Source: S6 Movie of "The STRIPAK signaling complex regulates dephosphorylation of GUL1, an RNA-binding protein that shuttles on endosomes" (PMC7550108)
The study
The authors compare protein phosphorylation in wild type and STRIPAK deletion mutants of Sordaria macrospora, then study GUL1, a homologue of the yeast RNA-binding protein Ssd1, with deletion and phosphorylation-site mutants and live fluorescence microscopy.

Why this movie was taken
It is part of the description of where GUL1 is in living hyphae. GFP-Rab5 (green, upper image) is an established marker of early endosomes; GUL1-DsRed (red, lower image) reports GUL1. The two channels were recorded simultaneously with dual-view optics, so the upper and lower images should be the same hypha. For co-localization work, two strains were grown together so that they fused and shared nuclei; the exact strains in this movie are not stated. No drug treatment is mentioned. 63x objective, 150 frames; the printed clock, in seconds, runs from 0 to 14.928 s, about 0.1 s per frame (the caption gives 150 ms exposure). Scale bar 10 µm.

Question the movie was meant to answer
How are the GUL1 and Rab5 signals distributed in the hypha, how does each behave over time, and how do the two compare?

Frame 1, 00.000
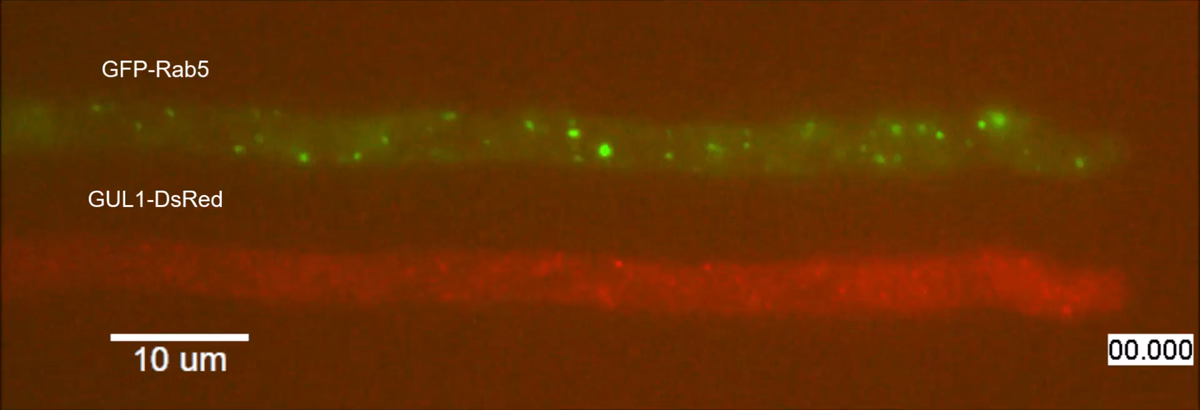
This is a living hypha of Sordaria macrospora, a tube about 4 µm wide whose tapered end is probably the growing tip. Rab5, a small GTPase, sits on early endosomes, which sort material taken up at the plasma membrane. In other filamentous fungi, kinesin-3 and dynein carry these endosomes both ways along microtubules, and in Ustilago mRNAs and RNA-binding proteins ride on them. GUL1 resembles yeast Ssd1, which binds mRNAs, many encoding cell-wall proteins, and controls their translation and localization. The movie therefore asks whether GUL1 is spread through the cytoplasm, travels in particles, or shares the endosomes' positions and movements.

At the start, Rab5 marks dozens of discrete endosomes along the whole hypha, many near the cell edge, over a weak haze that probably combines cytosolic Rab5 with out-of-focus organelles. The endosomes differ in brightness; the largest spots may be clusters or fused endosomes. GUL1 instead fills the cytoplasm, with a grainy texture and a few weak puncta, perhaps ribonucleoprotein particles. Most bright endosomes have no equally distinct GUL1 spot at the matching place, though a weak association could be hidden by the cytoplasmic pool. One frame cannot show which particles move, or whether any move together.

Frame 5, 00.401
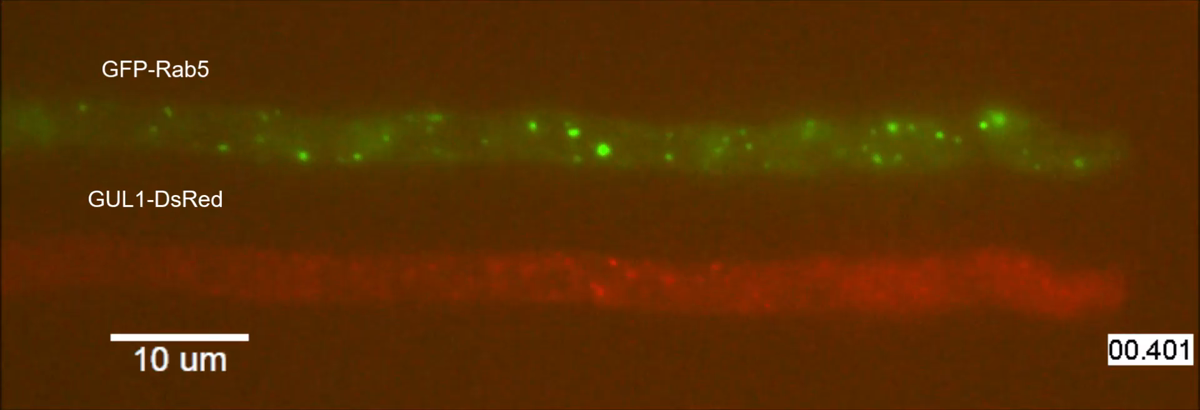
Early endosomes are already being transported, but only some of them. Behind the tip region, at least two faint Rab5 endosomes each travel about 1 µm away from the tip in 0.4 s, advancing steadily in every exposure at roughly 2.3-2.8 µm/s. Such straight, sustained motion fits a motor on a microtubule much better than diffusion. Dynein is the likely candidate for this direction, as in other fungi, but microtubule polarity is not visible here. Another faint endosome seems to move tipward. Most of the brightest endosomes, including the largest, barely shift, so the hypha as a whole is not streaming; they are probably tethered or between runs.

GUL1 remains mostly cytoplasmic. A few puncta mid-hypha persist and shift by about half a micrometre, while one near the tip fades, perhaps by leaving focus, although the nearest Rab5 endosome stays. No GUL1 spot clearly accompanies the running endosomes, but faint cargo could be lost in the cytoplasmic signal.

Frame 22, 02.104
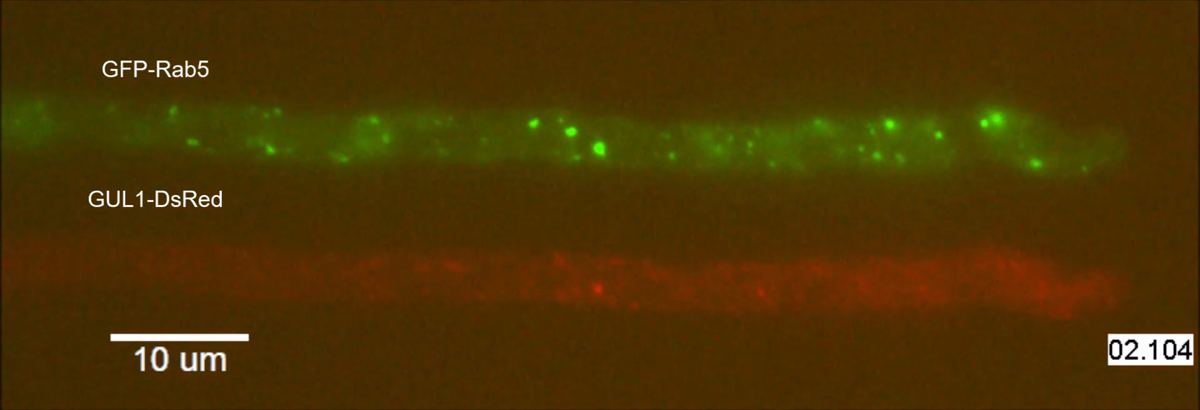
An early endosome just behind the tip has switched from near rest to a run. It travels about 3 µm away from the tip in 1.7 s, accelerating from under 1 to nearly 3 µm/s, as if motors engaged progressively or a tether released. It brightens, perhaps by moving into focus, and ends overlapping a fainter, stationary endosome. Further back, one fainter Rab5 endosome retreats about 4 µm at roughly 3 µm/s and others about 2 µm, while neighbours stay put. This again argues against bulk flow and for transport of individual organelles.

GUL1 is on the move too, in particles barely above the cytoplasmic pool. One in the front half advances about 3 µm tipward at roughly 2 µm/s, another far behind the tip runs tipward at nearly 3 µm/s, and from about 1 s a third, on the opposite side of the cell from the large mid-hypha endosome, heads away from the tip at about 3 µm/s. These are motor-like speeds. None follows the tip runner.

The large endosome stays parked, and the GUL1 punctum matching it strengthens roughly twofold against the cytoplasm while Rab5 there hardly changes, so bleed-through is an unlikely cause. The next-brightest endosomes lack a clear GUL1 counterpart.

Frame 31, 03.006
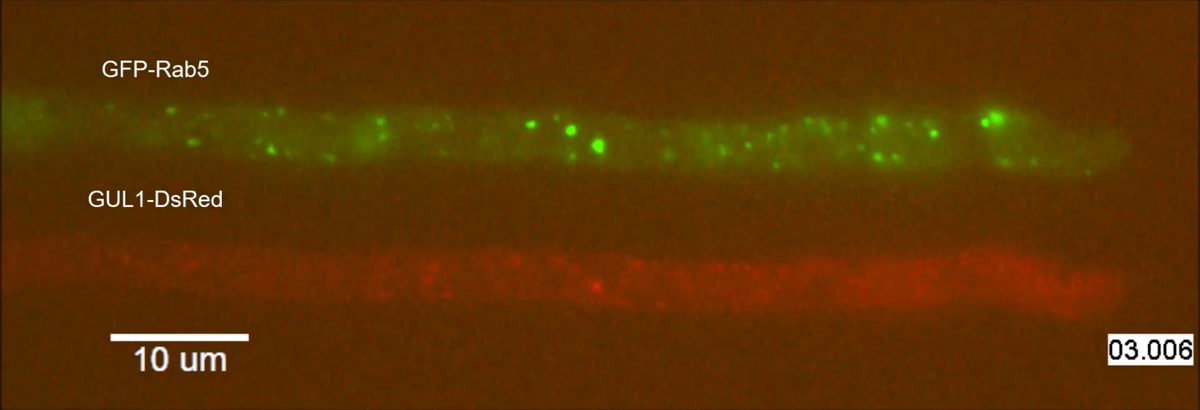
The early endosome near the tip keeps running away from it, covering about 2.3 µm more in 0.9 s. It holds roughly 2.5 µm/s, so the earlier acceleration has levelled off, as expected once motors, probably dynein, are fully engaged. It also separates from the fainter endosome it overlapped, which stays in place, so the two passed each other or touched only briefly. The runner dims as it goes, probably because its track leaves the focal plane, although Rab5 loss cannot be excluded.

Transport runs both ways. In the front half, two faint Rab5 endosomes advance tipward, the clearer one by about 2-3 µm at roughly 2 µm/s. A bright endosome meanwhile creeps rearward at only about 0.6 µm/s, and the pair nearest the tip stays parked. Transport state is therefore set organelle by organelle.

The GUL1 punctum at the large, parked endosome persists. A second GUL1 particle, behind it, continues away from the tip at about 3 µm/s, covering nearly 3 µm in the interval. Since it passes organelles that do not move, this is transport of the particle itself rather than streaming. No distinct GUL1 spot follows the tip runner.

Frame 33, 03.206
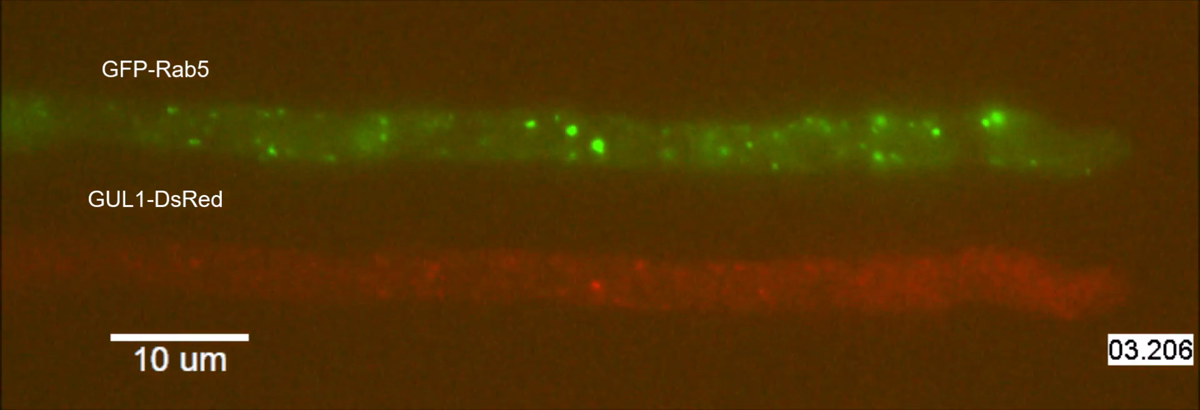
Early-endosome transport continues selectively over this 0.2 s. The runner behind the tip moves a further roughly 0.5 µm away from it and fades almost into the haze, consistent with its track leaving focus. Further back, a faint Rab5 endosome near the cell edge advances about 0.4-0.5 µm toward the tip. This extends the tipward run already under way, at about 2 µm/s, so kinesin-3 is a reasonable candidate from other fungi, although no motor is seen here. The bright endosomes, including the pair nearest the tip, stay parked.

In the front half of the hypha a weak GUL1 punctum stands out, clearest at the end. It is not new: GUL1 has been visible there, fluctuating in strength, since about 1.5-2 s, and it does not move. No Rab5 above background lies at the matching position, so GUL1 can concentrate in a parked particle free of detectable Rab5. The GUL1 punctum matching the large, parked endosome persists, while the GUL1 particle behind it keeps running away from the tip.

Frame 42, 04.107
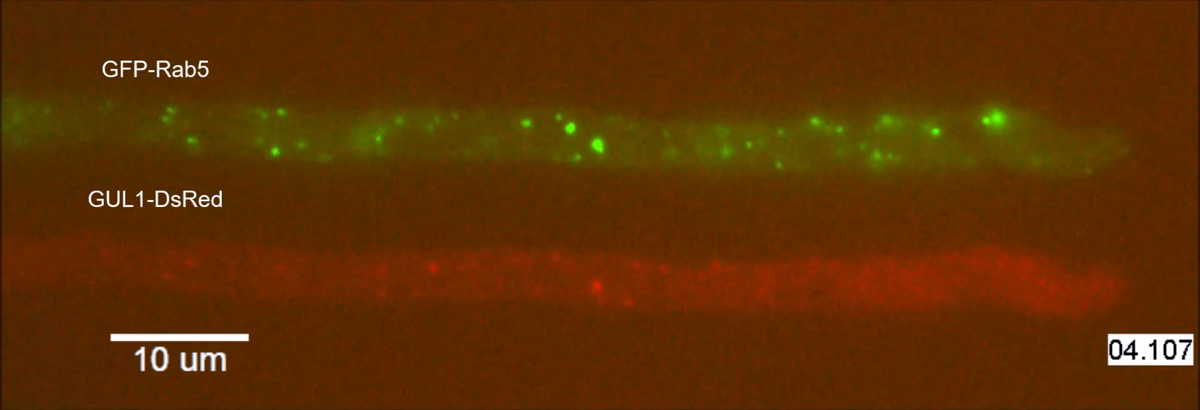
Motor-like transport continues in both channels. The tip runner has not lost its Rab5: it passes the bright tip pair along the opposite edge of the cell and carries on rearward for another 2 µm or so, dim but followable, slowing towards the end. Its fading was therefore probably focal. In the front half, a blurred Rab5 patch, where the faint tipward runner arrives, resolves into two endosomes about 1.8 µm apart. They were probably clustered organelles separating or entering focus; fission is not shown. The large mid-hypha endosome and the tip pair remain parked.

The GUL1 particle that has been running away from the tip stops around 3.6 s, after about 7 µm, and a particle at the same place then heads back tipward at about 2.3 µm/s. A reversal is the simplest reading, as expected of cargo that can engage opposing motors, although two crossing particles cannot be excluded. Another GUL1 particle, just tipward of the large endosome, becomes distinct and sets off tipward, covering about 1 µm. Only a very faint Rab5 haze lies along its path.

The parked GUL1 punctum in the front half weakens briefly around 4.0 s but stays in place, still without Rab5. The one at the large endosome persists.

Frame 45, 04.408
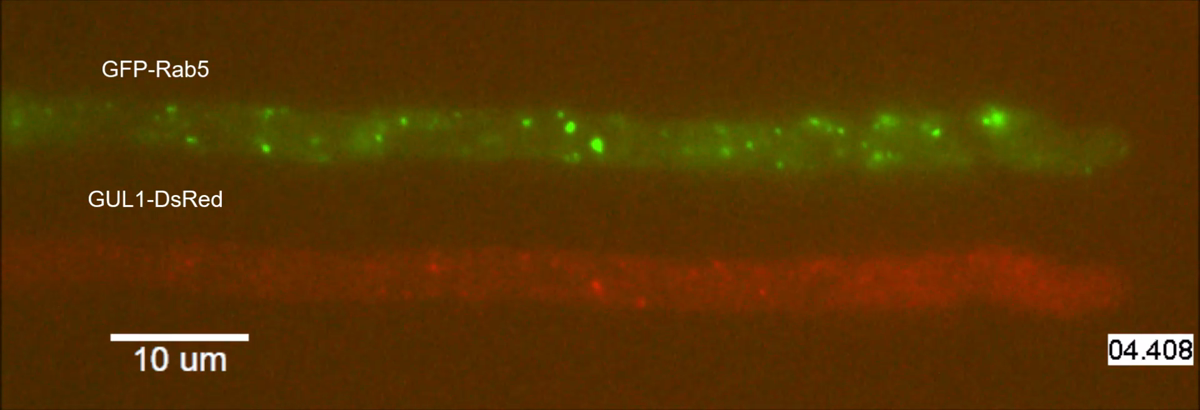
A GUL1 particle is travelling. The one just tipward of the large parked endosome advances another 0.9 µm toward the tip along the cell edge, moving the same way in every exposure at about 3 µm/s. With its earlier shift, this is motor-like transport rather than diffusion, probably of a ribonucleoprotein particle on a microtubule; GUL-1 aggregates in Neurospora also move in a microtubule-dependent way (PMC10512220). No bright Rab5 endosome moves with it, but a very faint Rab5 signal lies at the matching position, so its carrier may be a Rab5-poor or out-of-focus endosome. Behind the large endosome, the other GUL1 particle continues tipward too.

Far behind the tip, a bright Rab5 endosome moves about 0.7 µm away from the tip, while a faint neighbour moves tipward at similar or higher speed, so transport there runs both ways. The large endosome and its matching GUL1 punctum remain parked.

In the front half, the stationary GUL1 punctum is distinct again, with no Rab5 at its position. It dimmed for a moment but did not leave.

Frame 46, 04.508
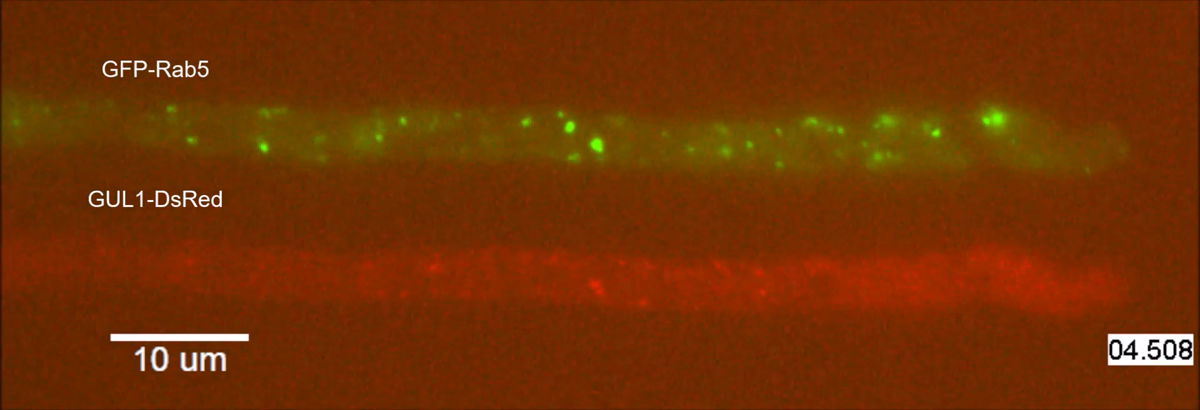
Transport simply continues over this single 0.1 s exposure. The travelling GUL1 particle, tipward of the large parked endosome, advances roughly another 0.2 µm. That is close to its earlier pace, so it has not stopped, although one exposure cannot establish a change of speed. A faint Rab5 spot lies within about 0.2 µm of it, weak but in the right place for a carrier.

At the large endosome, which stays parked, the GUL1 punctum becomes elongated on its rearward side. This could be a particle beginning to separate, or one passing close by; Rab5 there keeps its compact shape. Far behind the tip, the bright Rab5 endosome shifts perhaps another 0.2 µm away from the tip, while most others hold position. A small Rab5 spot near the apex fades in place, which could simply be loss of focus.

GUL1 seems stronger throughout the hypha, but the background outside the cell brightens too, so this is not evidence of protein accumulation.

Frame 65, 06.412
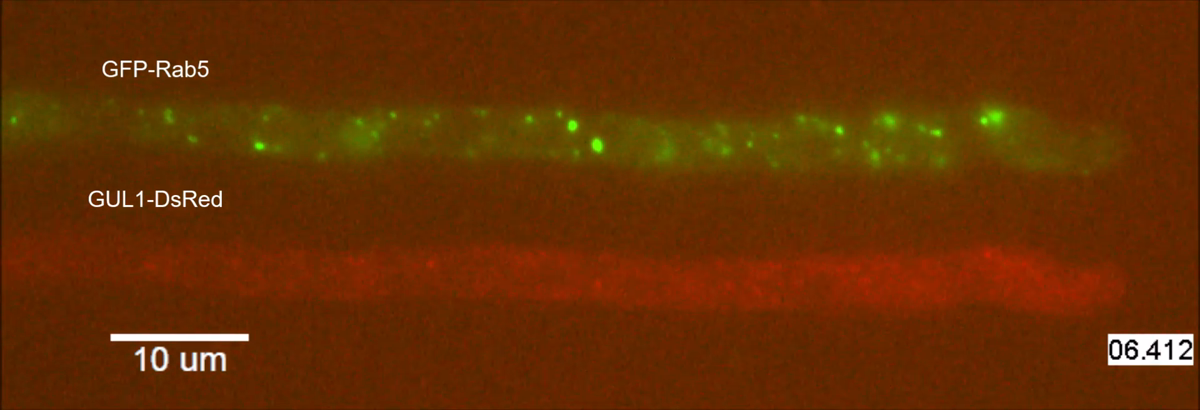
Many organelles now run at once, in both directions, although the brightest stay parked. One faint Rab5 endosome leaves the side of the large mid-hypha endosome and covers about 4 µm tipward at 3 µm/s. Another, further forward, also advances about 4 µm tipward at 2.5 µm/s, and a third runs about 4 µm away from the tip far behind it, passing a tipward one. The runners are small; the bright endosome far behind the tip only creeps.

At the large endosome, part of the GUL1 punctum leaves. It separates within about 0.3 s and moves roughly 3 µm rearward at 2.7 µm/s, with a weak Rab5 signal along the same path. GUL1 left behind falls below half its former strength while Rab5 stays bright, so bleed-through cannot explain the pairing. The particle undocked, or had been parked against the endosome.

The GUL1 traveller tipward of it runs on until about 5.5 s, more than 4 µm in all, then fades. Further back, another GUL1 particle runs more than 5 µm rearward at about 3 µm/s. Two GUL1 puncta stay in place: one beside faint Rab5, one in the front half without any. A weak GUL1 punctum also becomes clearer within half a micrometre of the tip pair.

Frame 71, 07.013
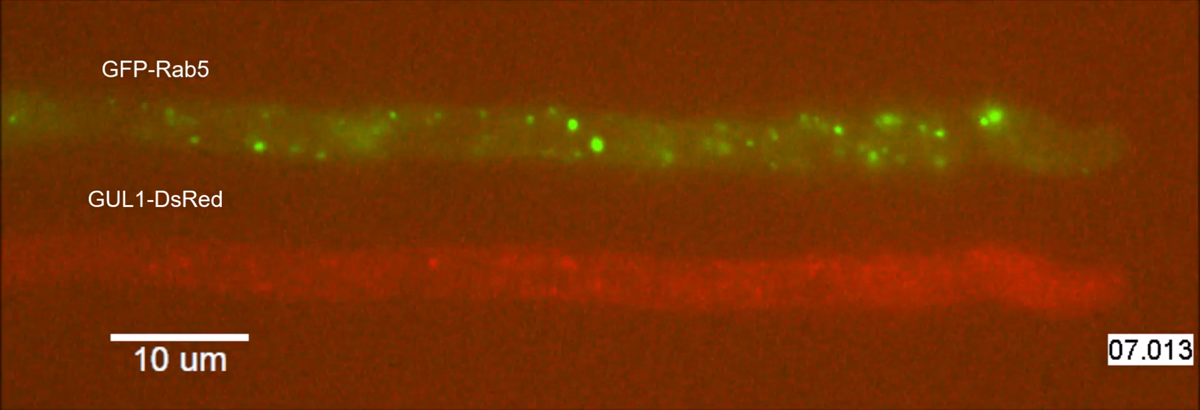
Most bright endosomes stay parked over these 0.6 s, while a few faint ones still move far behind the tip, one of them about 1 µm tipward. GUL1 puncta keep changing. The Rab5 pair nearest the tip holds position, yet the weak GUL1 punctum close to it drifts perhaps 0.3 µm away from the tip and fades into the cytoplasmic signal by the end. This fits brief contact, chance passage or particle dispersal better than stable attachment, although so small a drift could be diffusion and the fading a loss of focus.

Far behind the tip, the GUL1 particle running rearward covers nearly another 2 µm at about 3 µm/s, faint but continuous, so GUL1 transport has not paused. Other GUL1 puncta are static. One behind the middle of the hypha remains fixed and is now the clearest, with weak Rab5 spots about half a micrometre away. It may be a tethered ribonucleoprotein particle, with weak endosome association still possible.

Near the apex, a small Rab5 endosome stays in place and becomes clearer. If it is the one that faded earlier, that fading was probably focal. No distinct GUL1 punctum matches it.

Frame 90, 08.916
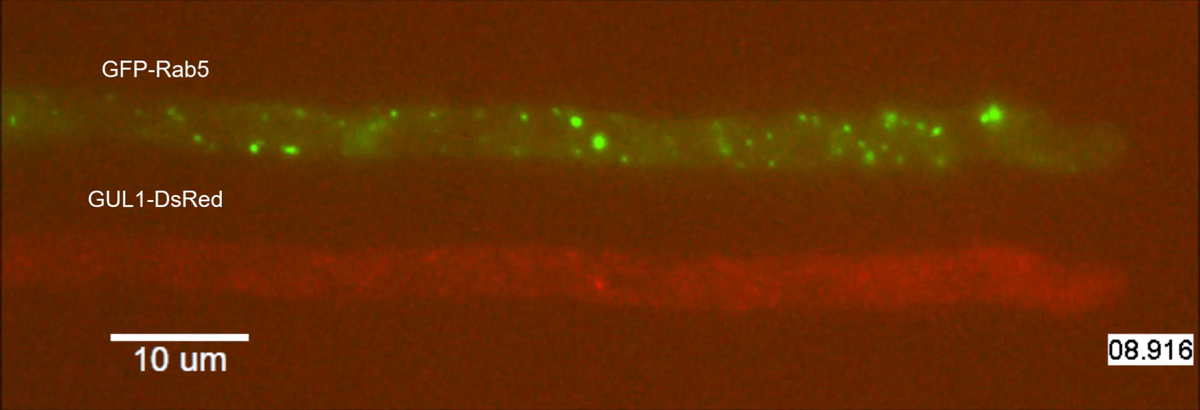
Early-endosome transport picks up again. Far behind the tip, a Rab5 endosome that stays parked for about 1 s runs 2 µm or slightly more away from the tip in the last 0.9 s, at roughly 2-3 µm/s, probably on dynein. Tipward of the large mid-hypha endosome, a fainter one retreats about 3 µm towards it, while two others move about 2 µm tipward, so both directions are in use. Near the apex, the small Rab5 endosome creeps about 0.9 µm rearward at only 0.5 µm/s, perhaps on slowly moving cortex or by hindered transport.

Far behind the tip, the GUL1 particle that had been running rearward stops around 7.7 s, and from the same place a GUL1 particle sets off tipward at about 2.5 µm/s. This looks like a reversal, although another GUL1 particle converges there and could instead have continued tipward.

GUL1 at the large parked endosome strengthens again and becomes the clearest punctum, from a level that had never quite reached zero. Recruitment, docking of another particle or focal fluctuation could each do this. A weaker GUL1 spot lies at the neighbouring bright endosome, yet others as bright in Rab5 show almost none, so bleed-through is not the explanation. The punctum further back weakens, shifts by about half a micrometre and persists.

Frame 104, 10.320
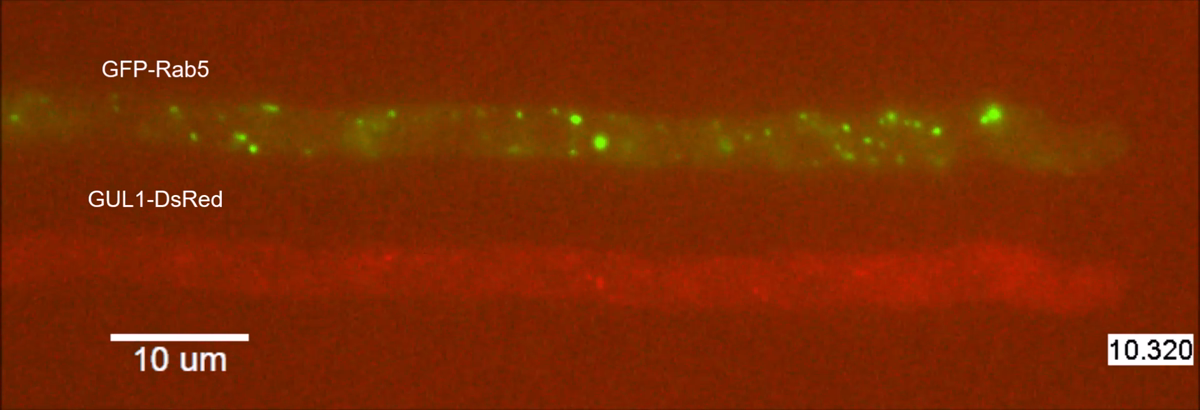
The early endosome far behind the tip completes a long dynein-like run, covering another 3.5 µm or so away from the tip at roughly 2.5-3 µm/s before stopping or slowing sharply in the last 0.2 s. It reaches the parked endosome, overlaps it, and a separate spot then emerges beyond it while one stays put. The simplest reading is that the runner passed its neighbour without fusing, perhaps on an adjacent track, although a swap of identities during the overlap cannot be excluded. A second Rab5 endosome along the opposite cell edge also moves rearward, but more slowly, by about 1.3 µm over the last 0.9 s. Near the apex, the small endosome's earlier creep largely stalls.

GUL1 particles travel separately from these bright movers. One far behind the tip continues about 4 µm tipward at 2.5-3 µm/s, and another, closer to mid-hypha, runs over 2 µm rearward at about 2.5 µm/s. Both lie along paths with a little more Rab5 than their surroundings, so a Rab5-poor endosome could carry them, but no bright one does. GUL1 at the large parked endosome varies in strength but stays detectable, and at the end a second weak spot lies beside it. This fits repeated or fluctuating association.

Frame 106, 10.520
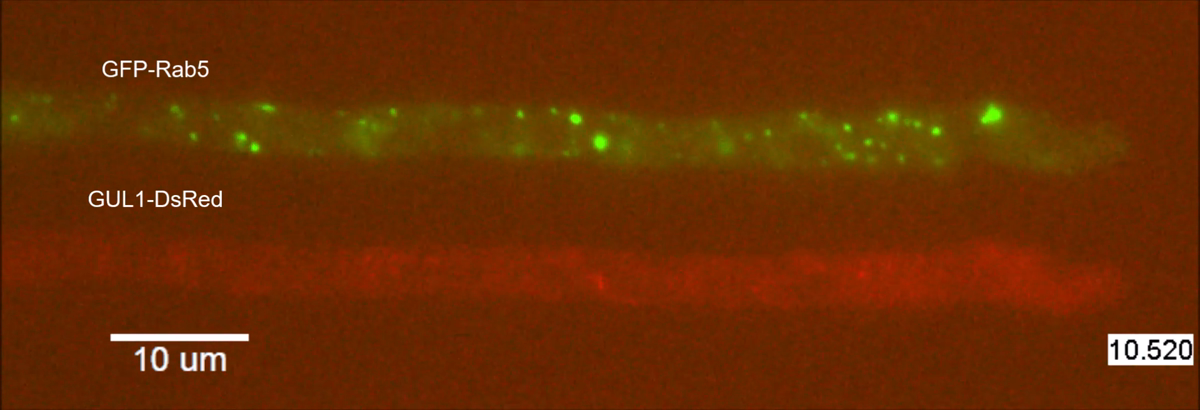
Most of the endosome network is at rest over these 0.2 s. The former runner far behind the tip and the endosome it passed both hold position, so its stop is now more convincing: its motors have probably disengaged or stalled, or it has become tethered. Along the opposite cell edge, the slower endosome shifts perhaps 0.2 µm further rearward, and just behind the bright neighbour of the large endosome a faint Rab5 endosome moves about half a micrometre rearward, so transport has not ceased. The pair nearest the tip draws together until its members are hardly separable, but contact or blur explains this as well as fusion.

GUL1 at the large parked endosome persists and looks slightly elongated, while the second weak spot beside it is no longer distinct at the end. That spot may have merged with the main punctum or left focus. The tip pair is also very bright in Rab5 yet has no distinct GUL1 punctum, which argues against simple bleed-through. The overall GUL1 dimming accompanies a darker background, so it does not show protein loss.

